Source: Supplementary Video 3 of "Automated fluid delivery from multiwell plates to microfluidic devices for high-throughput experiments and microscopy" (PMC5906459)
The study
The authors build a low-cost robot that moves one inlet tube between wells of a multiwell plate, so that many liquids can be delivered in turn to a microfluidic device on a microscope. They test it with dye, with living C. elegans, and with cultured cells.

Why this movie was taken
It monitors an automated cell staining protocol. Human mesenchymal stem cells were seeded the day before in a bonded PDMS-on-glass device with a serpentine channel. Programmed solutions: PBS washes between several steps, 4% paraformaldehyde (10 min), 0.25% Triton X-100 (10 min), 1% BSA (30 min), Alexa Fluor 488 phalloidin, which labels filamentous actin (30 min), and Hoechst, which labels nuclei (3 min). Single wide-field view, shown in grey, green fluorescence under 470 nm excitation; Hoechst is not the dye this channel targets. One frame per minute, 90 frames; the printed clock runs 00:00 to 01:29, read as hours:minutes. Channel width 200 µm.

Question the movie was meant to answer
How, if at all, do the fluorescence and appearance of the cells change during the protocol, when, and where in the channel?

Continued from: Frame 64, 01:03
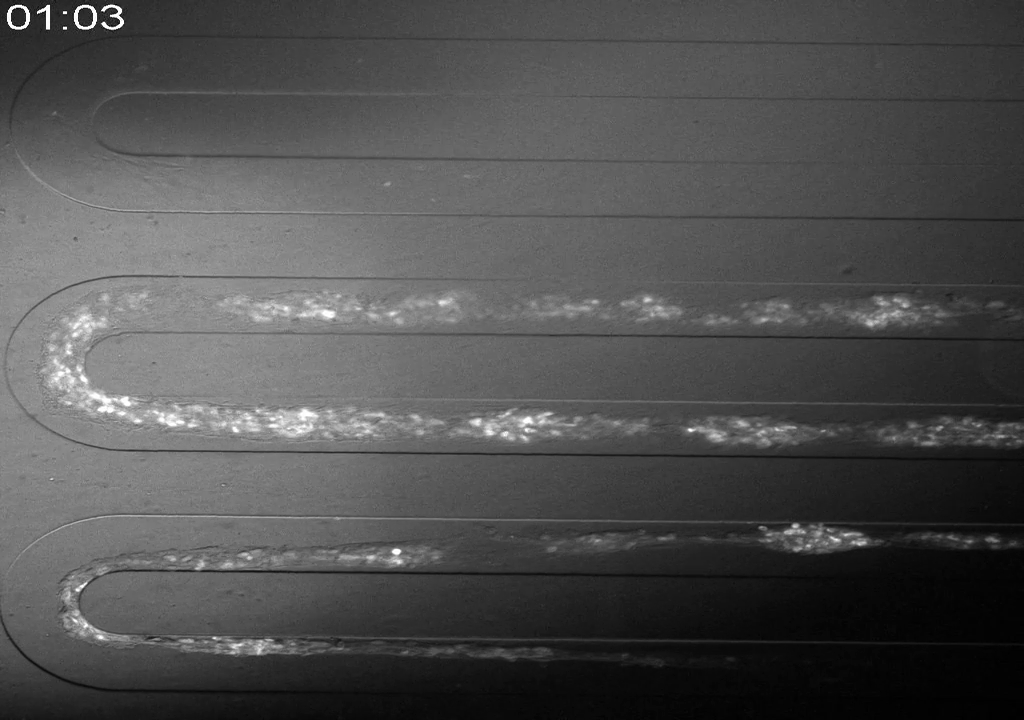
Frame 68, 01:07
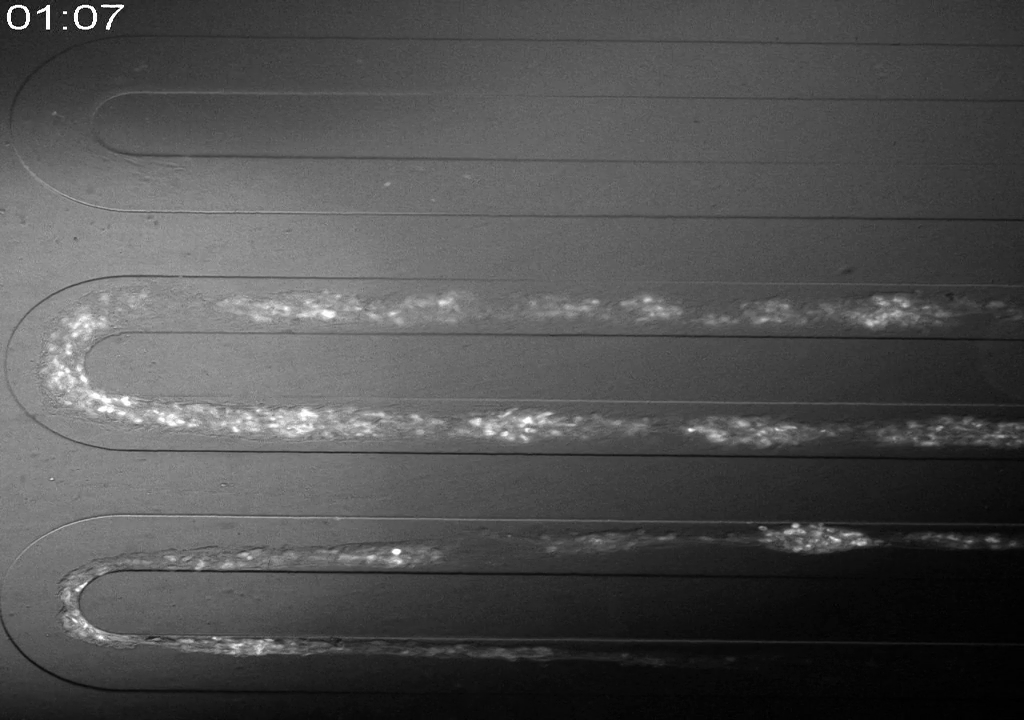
The fixed, permeabilised cells still show no phalloidin uptake. The thin streaks in the upper loop do not strengthen over these four minutes, and the hazy cell margins in the middle loop gain neither brightness nor fibres. The bright bodies around the bends, in both arms and in the knot keep their places and intensity, so the retained label and crosslinked cells remain stable.

Phalloidin is small and, in permeabilised cells generally, begins marking exposed filaments within minutes, so thinly spread cells should show it early. Most simply, the cells are still in BSA or wash because the washes between steps push phalloidin later than the incubation times alone would suggest. Alternatively, phalloidin is present but its signal is still too weak against the residual label and bright background at this magnification. Only a sustained rise in the cells would separate these.

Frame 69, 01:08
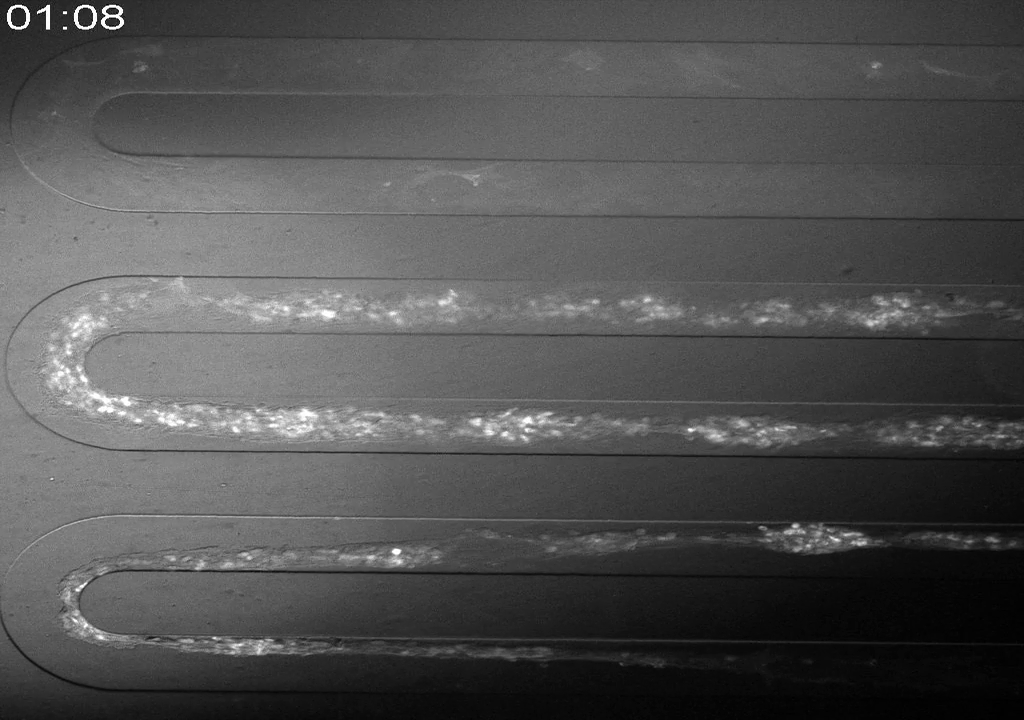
The fixed, permeabilised cells are now taking up phalloidin, and the first labelling appears within this single minute. In the upper loop, emptied of starting label since Triton, thinly spread cells with long, branched processes emerge where almost nothing showed at 01:07. Another appears against the outer wall in the gap of the middle loop's upper arm, and the sparse stretch of the lower cord gains faint strands. The broad, tapering shapes fit filamentous actin filling whole cell bodies, though single fibres are not resolved.

The uptake is not confined to the sparse cells. The middle band rises by about as much as the upper loop, around and between its bright bodies, where the retained label makes the gain harder to see. All three loops start in the same minute, so dye reaches the whole field within one frame interval.

The fluid brightens slightly too, most clearly in the cell-free part of the lower loop, where no cell can account for it; this is unbound dye passing through the channel.

Some upper-loop cells therefore stayed anchored after fading at 00:21, supporting label leakage over detachment. BSA and washing probably lasted until about now.

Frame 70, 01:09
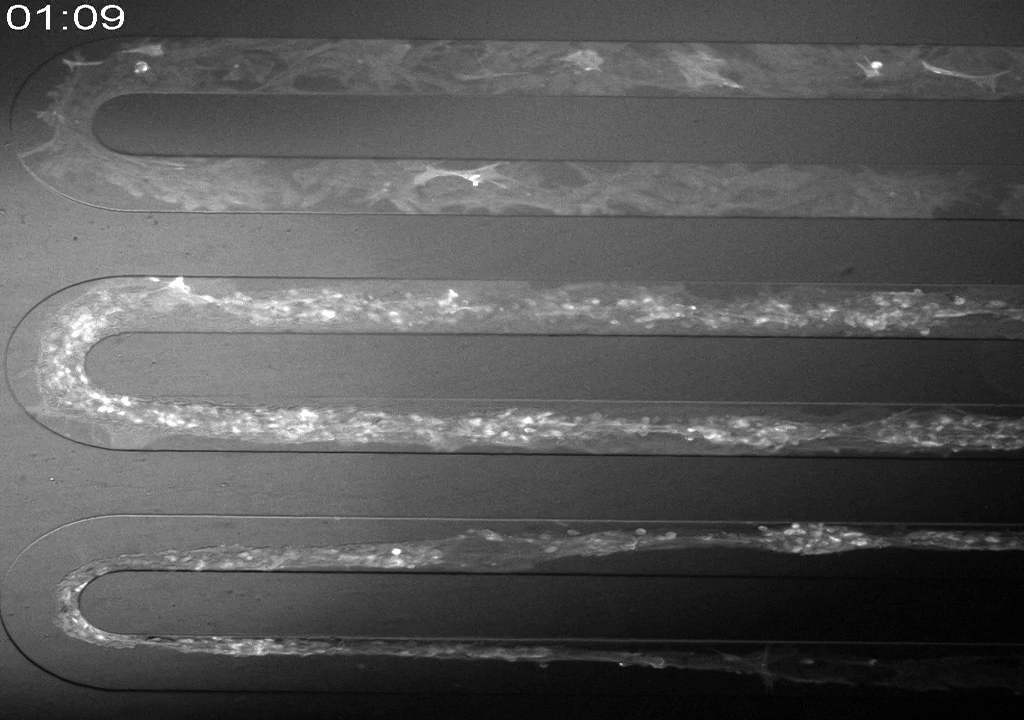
The fixed, permeabilised cells are binding phalloidin rapidly throughout the channel, so that within one minute filamentous actin reveals whole cells that were nearly invisible. The upper loop now shows an almost continuous carpet of flat, spread cells with dark gaps between them. The branched cells first seen at 01:08 brighten strongly, perhaps because they are thicker or richer in filaments. Most upper-loop cells had therefore stayed attached but carried little starting label.

In the middle loop, thin actin-containing sheets extend from the dense band toward the walls, and elongated strands appear between bright bodies; the upper arm of this band gains as much signal as the upper loop. The lower cord gains strands and outlined rounded cells, and its faint tail proves to contain spread cells. The crowded part of the lower arm beside the bend and the knot gain least.

The faint glow of the open lumen beside the cord largely fades while the cells brighten, so the signal now comes from bound dye and the free dye seen at 01:08 has been taken up by actin, flushed on, or both. That dark space also supports a real cell-free zone, though not how it formed.

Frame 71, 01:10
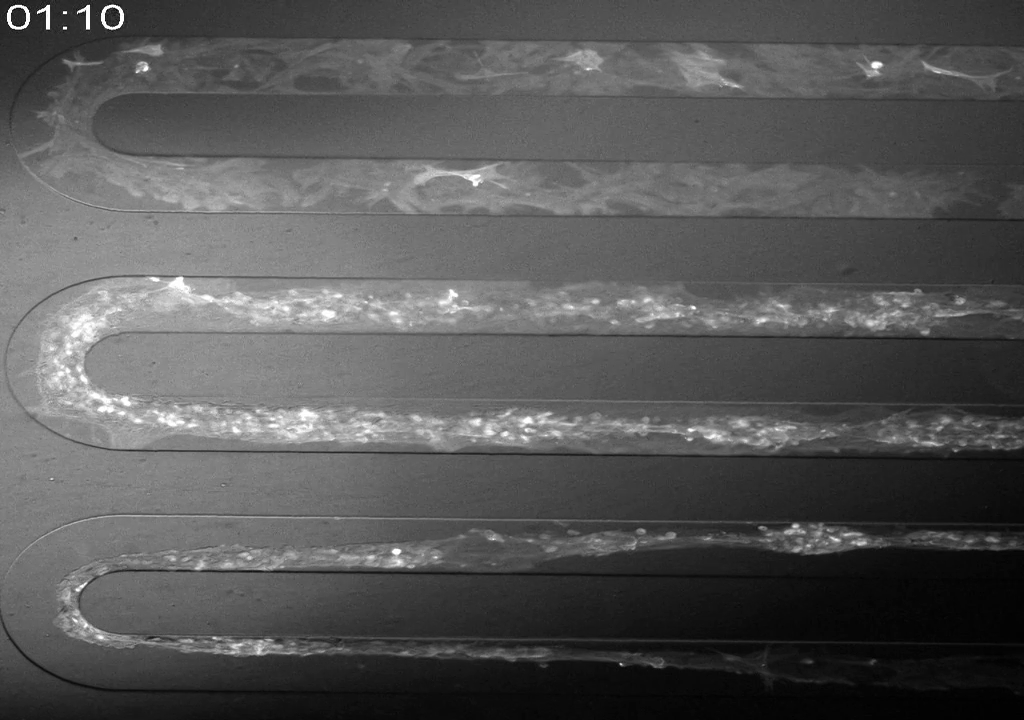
The permeabilised cells keep the actin labelling they gained at 01:08 to 01:09, and the rapid rise has largely levelled off. About nine tenths of the gain was already in place at 01:09; this minute adds most of what remains. In the upper loop, the same spread sheet and branched cells persist, a little brighter. The crowded middle band and lower cord gain a similar small share, so uptake there keeps pace with the exposed cells and does not lag far behind.

The most exposed filaments probably bound phalloidin quickly, leaving slower filling of less accessible sites. Alternatively, if flow has stopped for incubation, abundant actin may have depleted the dye in this shallow channel, so a plateau need not mean saturation; the fluid's glow, bright at 01:08 and mostly gone by 01:09, is compatible with that, or with the dye having been flushed on. The cell layer stays in place, so the crosslinked tissue withstood the solution change; only a rounded, strongly labelled cluster at the outer edge of the lower cord's sparse stretch swings by a few micrometres, as loosely attached cells would.

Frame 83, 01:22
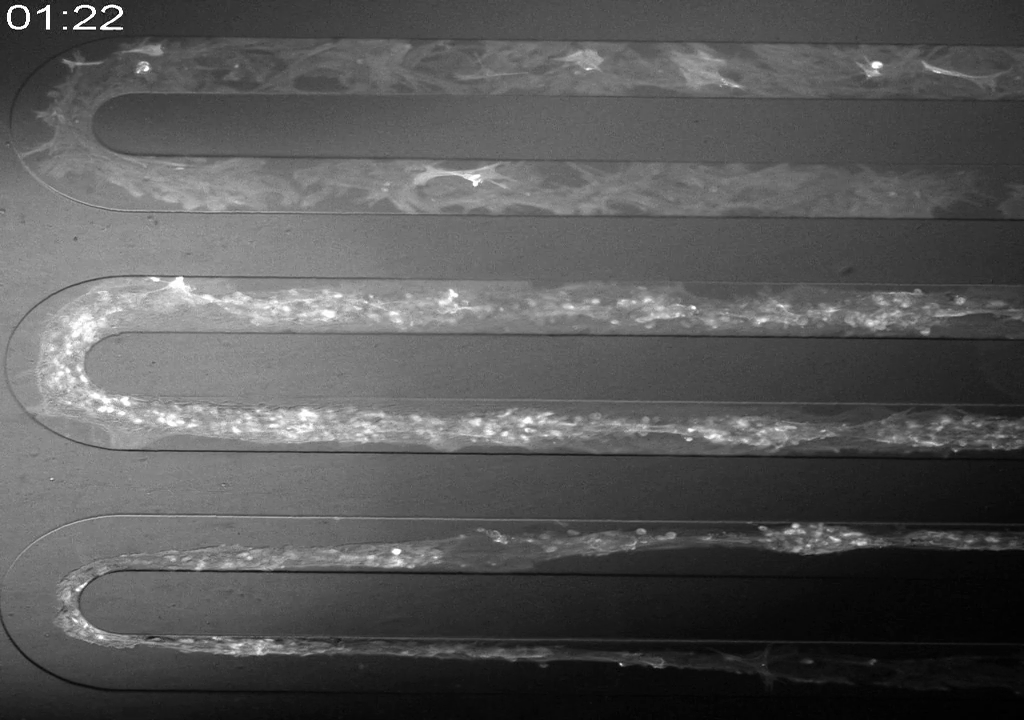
The fixed, permeabilised cells hold the actin labelling they gained at 01:08 to 01:09, with almost no further rise over these twelve minutes. In the upper loop, the same carpet of spread cells and the same branched, strongly labelled cells persist at nearly constant intensity. The crowded middle band and lower cord creep upward by a few percent, slightly more than the upper loop does. The layer does not move, apart from the loose rounded cluster at the edge of the lower cord's sparse stretch, which swings further in the first minutes and then settles.

Phalloidin generally binds filaments tightly and dissociates slowly, so a stable signal is expected whether dye is still present or has been washed out. The plateau could mean that accessible filaments are saturated or that the dye in a stopped channel is used up. The small late gain in the crowded cells fits slow penetration of a little remaining dye into thick tissue, but it is close to the limit of what the movie can show.

Counting thirty minutes from 01:08, the cells would still be in phalloidin, and nothing here marks a wash or Hoechst.

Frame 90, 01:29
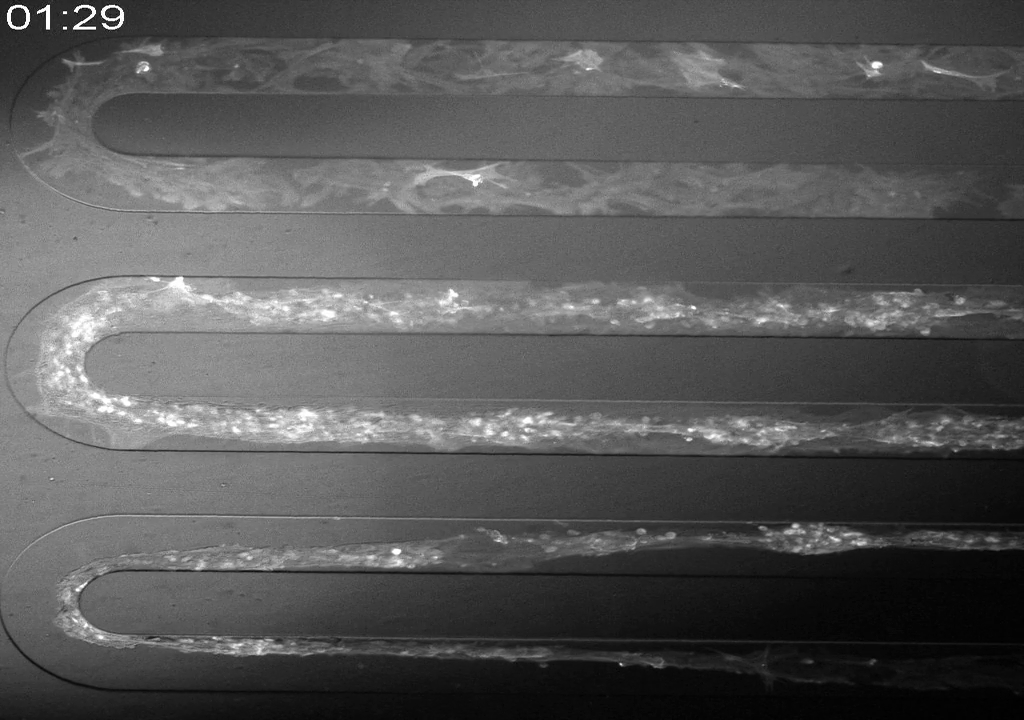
The fixed, permeabilised cells end the movie with their actin labelling intact and stable. Over these last seven minutes, the spread cells and branched, strongly labelled cells of the upper loop keep their shapes and intensity. The thin sheets beside the middle band, its bright bodies and the lower cord also show no change, and even the slow gain of the crowded cells has stopped. About twenty minutes of nearly stable signal after the rapid rise fits phalloidin held tightly on crosslinked filaments, and argues against much bleaching at this imaging rate.

Counting thirty minutes from 01:08, phalloidin incubation would outlast the movie, so the Hoechst step may not be recorded. If dye instead arrived earlier and became visible late, washing or Hoechst could fall here unseen: bound phalloidin should survive a wash, and Hoechst is poorly excited at 470 nm. The cells therefore cannot tell us whether nuclear staining has occurred, only that they remain anchored and actin-labelled.

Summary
Human mesenchymal stem cells attach to glass and to one another, and this protocol turns them into a fixed, permeabilised, actin-labelled preparation. At 00:00 compact cells crowding the middle loop and lower cord already carry an unexplained label, while the upper loop shows only dim patches. Until about 00:06 the tissue still moves: the lower cord's tail is drawn about 35 µm toward the bend, probably by cell contraction. Movement stops by 00:08 as crowded cells begin to brighten, by about a fifth until 00:17, consistent with paraformaldehyde arriving. They dim slightly to 00:20. At 00:21 exposed cells abruptly lose label, nearly all of it by 00:23, and crowded cells fade over about thirteen minutes, with a second, faster drop at 00:31 to 00:34, probably because Triton opens membranes and washing then clears released label. Signal stays flat from 00:34 to 01:07, consistent with BSA and washing. At 01:08 to 01:09 phalloidin apparently binds filamentous actin in all loops, revealing a nearly continuous layer of spread cells in the upper loop, thin sheets beside the middle band and spread cells in the cord's tail. This labelling remains nearly stable through 01:29. The emptied upper loop had kept its cells.

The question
Largely. Crowded cells brighten modestly (00:06 to 00:17) and stop moving. Cells then lose starting label, within two to three minutes in the upper loop and gradually in dense regions, which end with roughly 40 to 50% of their peak, less in the lower cord's tail. Finally they gain probable actin staining (01:08 to 01:09). That gain is easiest to see in the upper loop, but the upper arm of the middle band gains as much; the knot and the crowded lower arm by the bend gain least. The first rise lasts about eleven minutes and the loss shows a second drop ten minutes after it began, close to the programmed ten-minute fixative and Triton steps. The movie does not identify the starting label or mark solution switches, so these assignments rest on order and timing. A brief glow of the open fluid at 01:08 supports dye arrival. BSA and Hoechst leave no distinct signature.

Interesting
First, compact, crowded cells carry much more starting label than spread cells, and it brightens when movement stops. Greater thickness, autofluorescence or a reporter or dye could explain the first; fixative chemistry or a change of medium the second. In HeLa cells formaldehyde instead dimmed EGFP (PMC6288139), so free EGFP is not an obvious match. Imaging unlabelled control cells through fixative and through buffer alone, with spectra and confocal thickness measurements, would test it.

Second, dense clusters retain label through permeabilisation. Fixative crosslinking or slow escape through packed cells could retain it; the long plateau favours firm holding. Varying fixation and Triton time in sparse and dense cultures, with bleaching controls, would separate these.

Third, neighbouring loops hold a spread sheet, a band with thin actin sheets reaching the walls, and a cord with open lumen. This could represent progressive contraction of a cell layer away from the walls. The cord's tail was still shortening before movement stopped, with its tip stretched behind it, which favours contraction, but flow drag or uneven seeding remain possible. Overnight live imaging after seeding, with and without blebbistatin and at matched densities and flow, would test whether myosin tension forms the cord.

